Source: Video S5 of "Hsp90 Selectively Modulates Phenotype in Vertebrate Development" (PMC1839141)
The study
The authors partly reduce Hsp90 function in zebrafish embryos, with the chemical inhibitors radicicol or 17AAG or with morpholinos, and examine development in wild-type and mutant strains.

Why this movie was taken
It is one of a set of movies of the heart in live control and inhibitor-treated embryos. This embryo was treated with radicicol. The movie is cited with the wild-type strain experiments, in which 10 µM radicicol was added at 30% epiboly (about 4.6 h after fertilization), left overnight and washed out; the exact strain, dose and age for this embryo are not given. Hearts were generally viewed from the ventral side in partly anaesthetised live embryos at 48–72 h after fertilization, under an inverted microscope. Single panel, greyscale transmitted light, no fluorescent marker. In normal embryos the heart tube bends into an S-shaped loop at about 22–30 h, placing the ventricle to the right of the atrium. 100 frames; frame interval and scale are not given.

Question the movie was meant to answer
What are the shape and left-right arrangement of the heart in this radicicol-treated embryo?

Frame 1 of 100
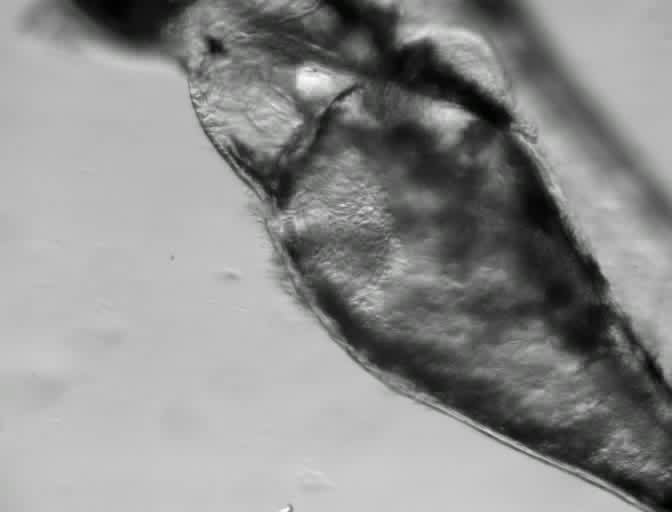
The heart of this radicicol-treated zebrafish embryo sits in the pericardial cavity, in the angle between the head, marked by the darkly pigmented eye, and the large opaque yolk. It is a two-layered tube, with contractile myocardium around endocardium. Blood returning over the yolk enters the atrium, passes to the ventricle and leaves through the outflow tract toward the gill arches. Normally the tube first jogs left under Nodal-related asymmetry signals, then loops so that the ventricle comes to lie right of the atrium. Hsp90 stabilises many signalling and cytoskeletal client proteins, and helps fold myosin in skeletal muscle, so partial inhibition from before gastrulation could disturb laterality, looping or chamber growth; the experiment asks which, if any, failed here.

In this frame, translucent, finely folded tissue, probably including a heart chamber, fills the front of the cavity. A clear, probably fluid-filled pocket lies behind it, and a dark oblique band running along the front of the yolk may be the inflow wall or the yolk–pericardium boundary. The embryo seems to lie obliquely or nearly side-on, so left and right cannot be assigned securely. One still cannot show beating; rhythmic wall movement should reveal which tissue is myocardium and where each chamber lies.

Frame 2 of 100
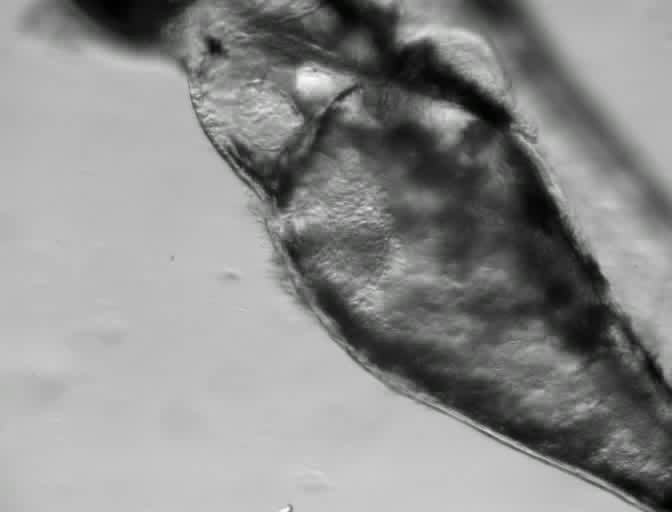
The heart is beating, and the chamber beside the yolk is probably refilling. Its headward margin has moved out toward the head while the yolk boundary, the clear pocket and the body outline stay put. The folded lines of the previous frame have given way to a rounder, fuller body with a coarse, granular interior, probably blood cells entering as the wall stretches.

Headward of it, a second outline is moving the opposite way: its edge near the yolk-side chamber has drawn up and its far edge has drawn in, so this compartment has shrunk while its neighbour grew. One chamber relaxing and filling as the next contracts is what an atrium and ventricle should do, and would make the chamber against the yolk, at the inflow end, the atrium. One interval cannot prove alternation, because one chamber may simply be pulling the other.

If this is a beat, cardiomyocytes in the treated embryo have assembled working sarcomeres despite reduced Hsp90 function. In zebrafish, loss of the muscle isoform Hsp90a blocks skeletal myofibrils yet leaves the heart beating (PMC4668643). Left-right position remains open.

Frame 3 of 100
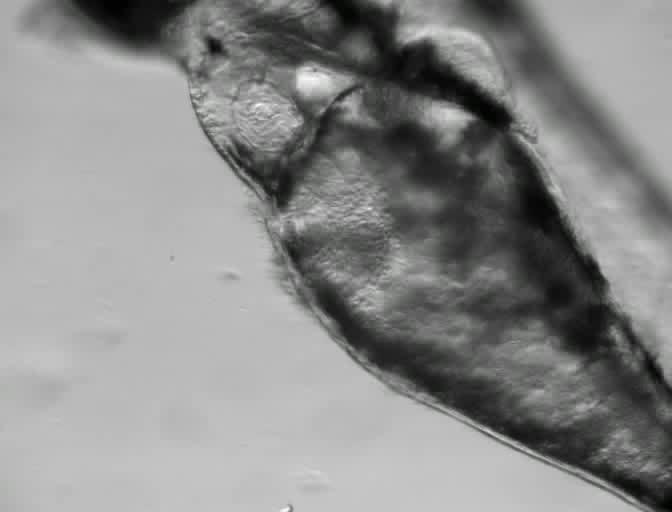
The chamber beside the yolk is now full: its outline closes into a nearly complete oval, and its headward margin lies farther toward the head than in either earlier frame. A thin, sharp rim encloses dense granular and wrinkled texture, which fits a stretched, thin-walled atrium packed with blood cells. A contracted wall thrown into folds could look as coarse, but it should not come with the largest outline so far.

The compartment headward of it is at its smallest, so the two have kept changing in opposite directions. Their outlines meet at a dark notch, probably the atrioventricular junction, although in this side-on view it could also be where two overlapping walls cross. If blood runs from yolk to head, the headward compartment would be the ventricle, now contracted; an outflow tract is a less likely alternative.

The yolk boundary and clear pocket stay fixed, so the heart and not the embryo is moving. Two chambers lying one headward of the other give a first view of the heart's shape, but a side-on view cannot say which lies left or right.

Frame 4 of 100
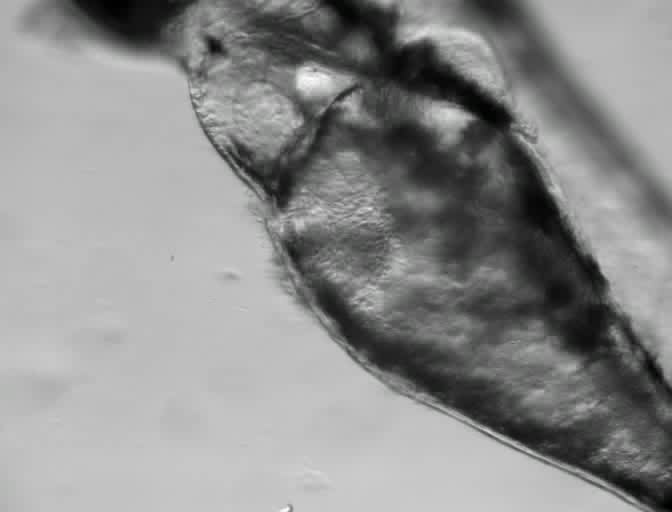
The chamber beside the yolk is probably starting to contract. Its outline has barely shrunk from the full oval, but the sharp rim and the granular interior have smeared together. Rapid movement of the wall, with blood cells being swept along, would blur both within one exposure; a shift of focus is less likely because the yolk boundary and clear pocket stay sharp.

The headward compartment is still small, so it has not yet visibly received blood. That order suits an atrium beginning to empty into a ventricle that has finished its own contraction and is ready to fill. One blurred frame cannot show the direction of blood flow.

The step from a crisp, packed chamber to a smeared one in one interval suggests that contraction is abrupt compared with filling. Working, coordinated myocardium therefore persists in this treated embryo, although a regular rhythm is not yet shown and left-right position is still unresolved.

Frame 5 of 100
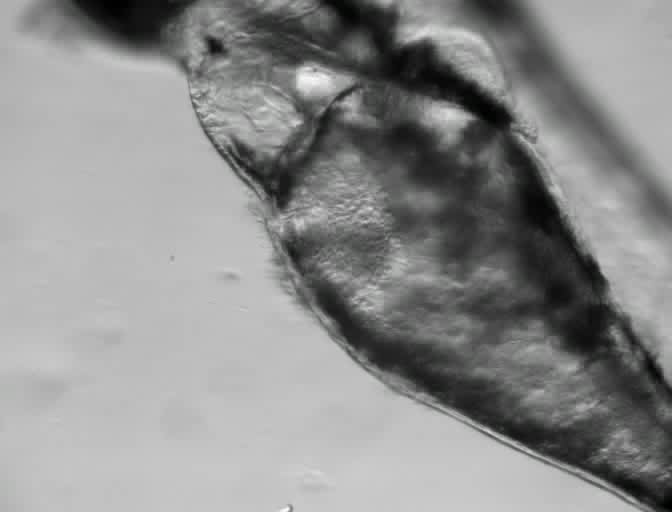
The chamber beside the yolk has emptied. Its headward margin has pulled back toward the yolk, leaving a short curved line across the smooth tissue, and the coarse grain has gone, as expected if blood cells were expelled. The remaining streaks and the paired arc along the edge nearest the clear pocket are probably folds of the slackened wall, or myocardium and endocardium seen edge-on.

The headward compartment has done the opposite: it has swollen, and its lower edge now reaches down over the tissue the yolk-side chamber gave up. One chamber emptying as its neighbour enlarges is what blood passing from atrium to ventricle would produce, though the blood itself cannot be followed across the junction.

Frame 1 showed nearly this same arrangement, so one beat has now run from emptied, through refilling and full, to emptied again in about four frames. If the true beat is not faster than the sampling, this treated embryo has two chambers contracting in turn. The view still hides left and right.

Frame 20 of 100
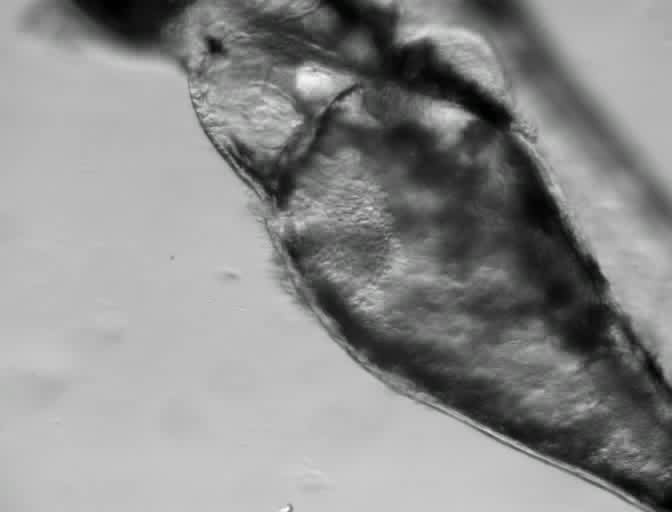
The heart keeps a steady two-step beat, repeating about every 3.7 frames. The chamber beside the yolk fills into a large, sharply rimmed oval, smears as it empties, and ends small and streaked; in the current frame it has emptied and is beginning to refill. When this chamber is full, its interior pattern differs from beat to beat while its rim returns to the same place. The coarse grain is therefore most likely moving blood cells, not folds of the wall. When it is emptied, the streaks recur almost unchanged, as wall folds should.

The headward compartment swells as its neighbour empties and shrinks as it refills. This repeated alternation fits an atrium against the yolk and a ventricle toward the head. Behind the pericardial boundary, fine texture on the front flank of the yolk also shifts slowly, probably blood cells returning over the yolk toward the inflow end, so blood is circulating.

Pacemaking, electrical coupling and sarcomeres therefore work in this treated embryo. The clear pocket and yolk boundary have not shifted, so no swelling is developing; looping direction remains hidden in this side-on view.

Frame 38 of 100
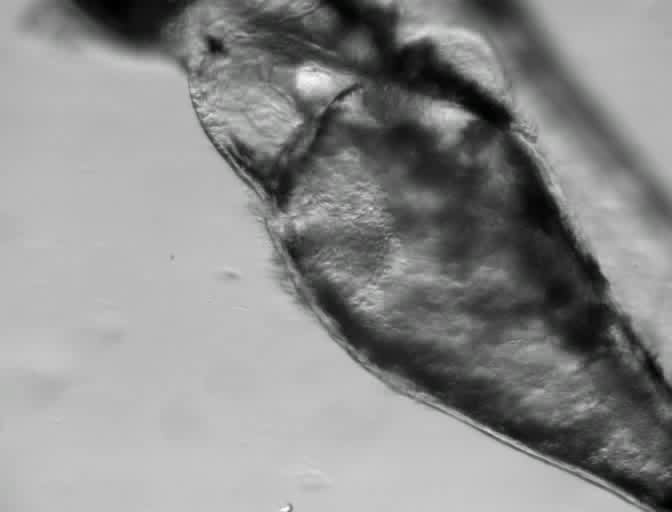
The heart's working state has not visibly changed: in the current frame the chamber beside the yolk has just emptied again, its headward margin drawn back and its wall streaked, while the headward compartment is swollen. Between full and emptied, the yolk-side chamber loses about a quarter of its length along the head–yolk axis; the headward one changes its depth by about 40% in the opposite sense. Both therefore move too much for one to be merely tugged by body-wall motion, and displaced blood is the simplest link between them.

The yolk-side chamber's rear edge stays nearly fixed beside the yolk while its headward margin travels, so cardiomyocytes are probably shortening against an anchored inflow end. When this chamber is full, the notch where the two outlines meet returns to the same place, which supports an atrioventricular junction there.

Stable cycling with unmoved pericardial boundaries argues against progressive contractile failure. The chambers lie largely end to end, headward and yolk-side, but a side-on view compresses the left-right axis, so this does not by itself show an unlooped heart.

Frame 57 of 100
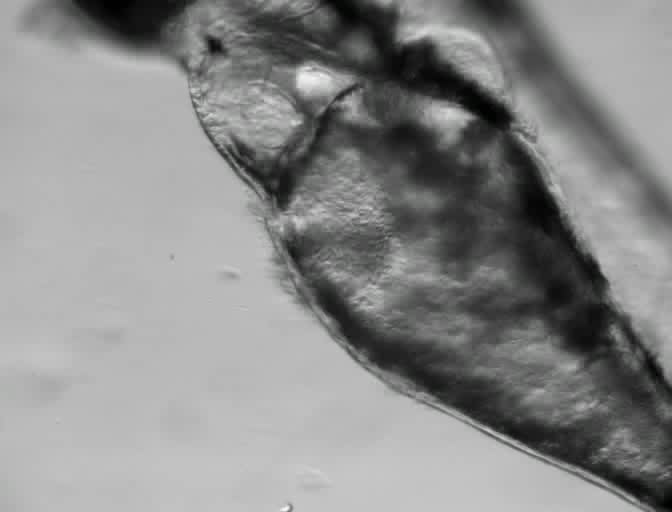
The heart's working state has not visibly changed, and the latest beat shows its timing. The yolk-side chamber filled until its rim closed around dense, granular blood, smeared in the next frame as it emptied, and now appears small and streaked, with arcs along its edge and its headward margin just starting to move out again. Emptying takes about one frame, while refilling and the full pause take the rest of the beat, so contraction is quicker than filling if the beat is not aliased. The blur during emptying supports that order.

The headward compartment enlarges quickly as its neighbour empties, then contracts more gradually while the neighbour refills. That delay suits conduction from atrium to ventricle, slowed at the junction as in other hearts, though no electrical signal is recorded here. The headward compartment could instead be an elastic outflow tract filled by a ventricle, but its position after a thin-walled, blood-filled chamber against the yolk favours a ventricle.

The pericardial cavity and yolk boundary have not moved. Two chambers in sequence are defensible in this treated embryo; their left-right placement is not.

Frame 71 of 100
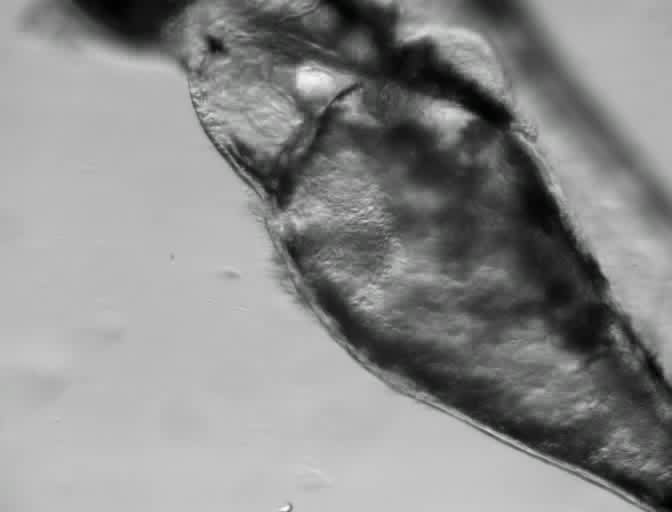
The heart's working state has not visibly changed: the yolk-side chamber has emptied again and shows the same streaks as after earlier beats, with the headward compartment swollen beside it. In the frames just before, the yolk-side chamber was full for about two frames, with coarse grain that differed between them as blood cells moved inside an unchanged rim. Full and emptied outlines return to the same limits, so neither the stroke nor the filling is visibly fading.

The small differences from one emptied view to the next arise because the beat lasts about 3.7 frames and each is caught at a slightly different moment, so they need not mean that the tissue has changed.

Fine texture on the front flank of the yolk keeps shifting while the neighbouring yolk stays still, probably blood spreading down over the yolk on its way to the inflow end. Continued return would explain how the atrium can refill so reliably. The treated heart therefore probably moves blood, although output cannot be measured, and the yolk boundary and clear pocket still show no swelling. Looping direction remains unresolved in side view.

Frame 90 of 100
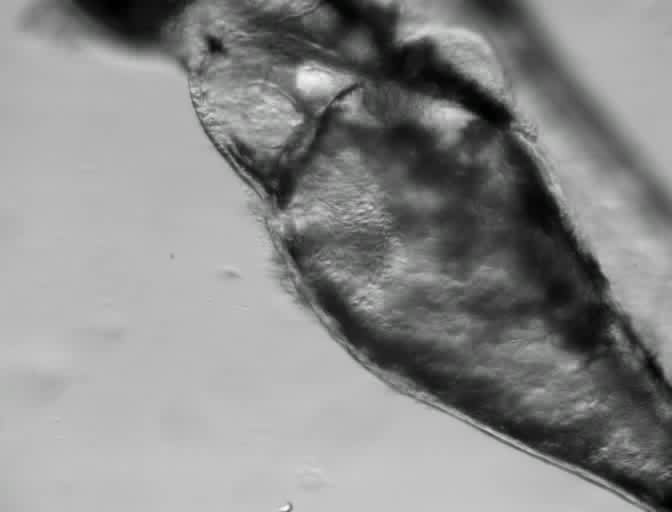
The heart's working state has not visibly changed, and this beat gives the clearest order. The emptied, streaked yolk-side chamber takes in blood and its headward margin moves out; it becomes a large, sharply rimmed oval packed with blood cells; it then smears as it contracts, and in the current frame it has emptied and is starting to refill. The streaks therefore belong to the emptied chamber and early filling, and the rough, grainy oval to the full one.

The headward compartment follows with opposite changes: it is largest when the yolk-side chamber is emptied, and smallest when that chamber is full. Atrial contraction filling a ventricle, which then contracts while the atrium refills, explains both movements and their order.

The clear pocket and pericardial boundary remain in place, so the treated embryo shows no loss of contraction or added swelling. A meeting point of the two outlines, visible as a notch when the yolk-side chamber is full, marks a probable atrioventricular junction. The chambers lie one headward of the other, but a looped pair seen from the side could do so too, and left-right placement cannot be called.

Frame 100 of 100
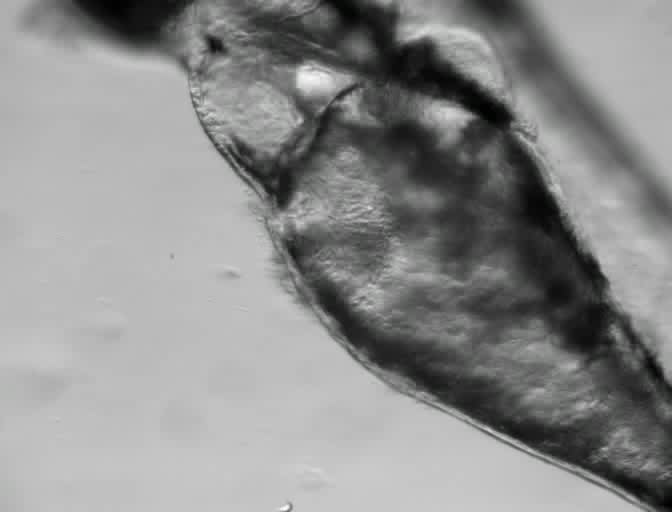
The heart's working state has not visibly changed: at the end of the recording the yolk-side chamber is caught partway through another contraction. It was full, rimmed and packed with blood cells one frame earlier; now its headward margin is moving back toward the yolk, its texture is smeared by rapid motion, and the headward compartment has already begun to swell. The smooth look therefore marks blood leaving, not a chamber reopening.

Across the recording the two compartments alternated at an apparently regular pace with no fading of either movement, and blood probably kept shifting on the yolk flank. Pacemaking, conduction between chambers and contraction therefore all appear to work in this treated embryo, without visible pericardial swelling; beats per minute and blood output remain unknown.

The heart has at least two working chambers, a probable atrium against the yolk and a probable ventricle toward the head, joined at a notch. Their end-to-end arrangement would suit a tube that failed to loop, but a normally looped or reversed heart may also show its ventricle headward in side view. Left-right arrangement cannot be determined.

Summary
The heart pumps when an electrical impulse, normally starting at the inflow end, spreads through coupled cardiomyocytes, so that the atrium contracts first and the ventricle after a delay. This radicicol-treated embryo kept that kind of two-step beat from frame 1 to frame 100. A thin-walled chamber against the front of the yolk, probably the atrium, filled into a large rimmed oval packed with blood cells (frames 3, 29, 40), contracted abruptly, blurred by its speed (frames 4, 100), and ended small and streaked (frames 1, 5, 38, 71), about a quarter shorter. A second compartment toward the head, probably the ventricle, changed oppositely: it was largest when the first was emptied, and about 40% shallower when it was full. The cycle repeated about 27 times, once every 3.7 frames, with no pause, slowing or fading. The coarse grain is most likely blood: it differs at each filling while the rim returns to the same place. Blood cells probably also moved over the front flank of the yolk, so circulation was present. The pericardial and yolk boundaries stayed still. With no frame interval, and possible aliasing, beats per minute are unknown.

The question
The movie answers partly for shape and not for left-right arrangement. The heart has two alternating chambers, one headward of the other, meeting at a notch that is probably the atrioventricular junction (frames 3, 29, 40). No S-shaped loop is seen. This largely end-to-end layout fits a heart tube that did not loop, and the authors title a companion side-on movie of a radicicol-treated embryo (Video S6) as absence of looping. The layout alone does not prove it: at 28–52 h a side view of a reporter embryo also shows the ventricle headward and the atrium behind it (PMC5962599), and the left-right axis is compressed here. I therefore favour absent or weak looping as a guess, and cannot separate it from normal or reversed looping by these frames. A ventral view of the same embryo, or chamber-specific myosin labelling, would settle it.

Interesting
First, the beat is regular and sequential despite Hsp90 inhibition; I am fairly certain of the rhythm and alternation. Contraction, coupling and conduction were spared or had recovered after washout. In zebrafish, loss of the muscle isoform Hsp90a stops skeletal myofibrils forming but leaves the heart beating with normal circulation (PMC4668643), so heart shape could be more sensitive than heart contraction. Graded doses with an Hsp90 activity readout and matched controls would test this.

Second, the yolk-side chamber empties quickly and refills more slowly, with its rear edge nearly fixed beside the yolk while its headward margin travels. I am moderately sure of the motion. It could reflect an anchored inflow end, uneven shortening or the viewing angle. High-speed, three-dimensional imaging of a myocardial reporter would separate these and rule out aliasing.

Third, the heart moved blood without visible pericardial swelling, whereas the oedematous embryo of Video S1 has a hugely distended pericardium and a stretched heart. If this heart is indeed unlooped, swelling is unlikely to be the cause, though earlier swelling that resolved cannot be excluded. My confidence is low. Following the pericardium and heart tube from 22 to 48 h in treated embryos would test it.

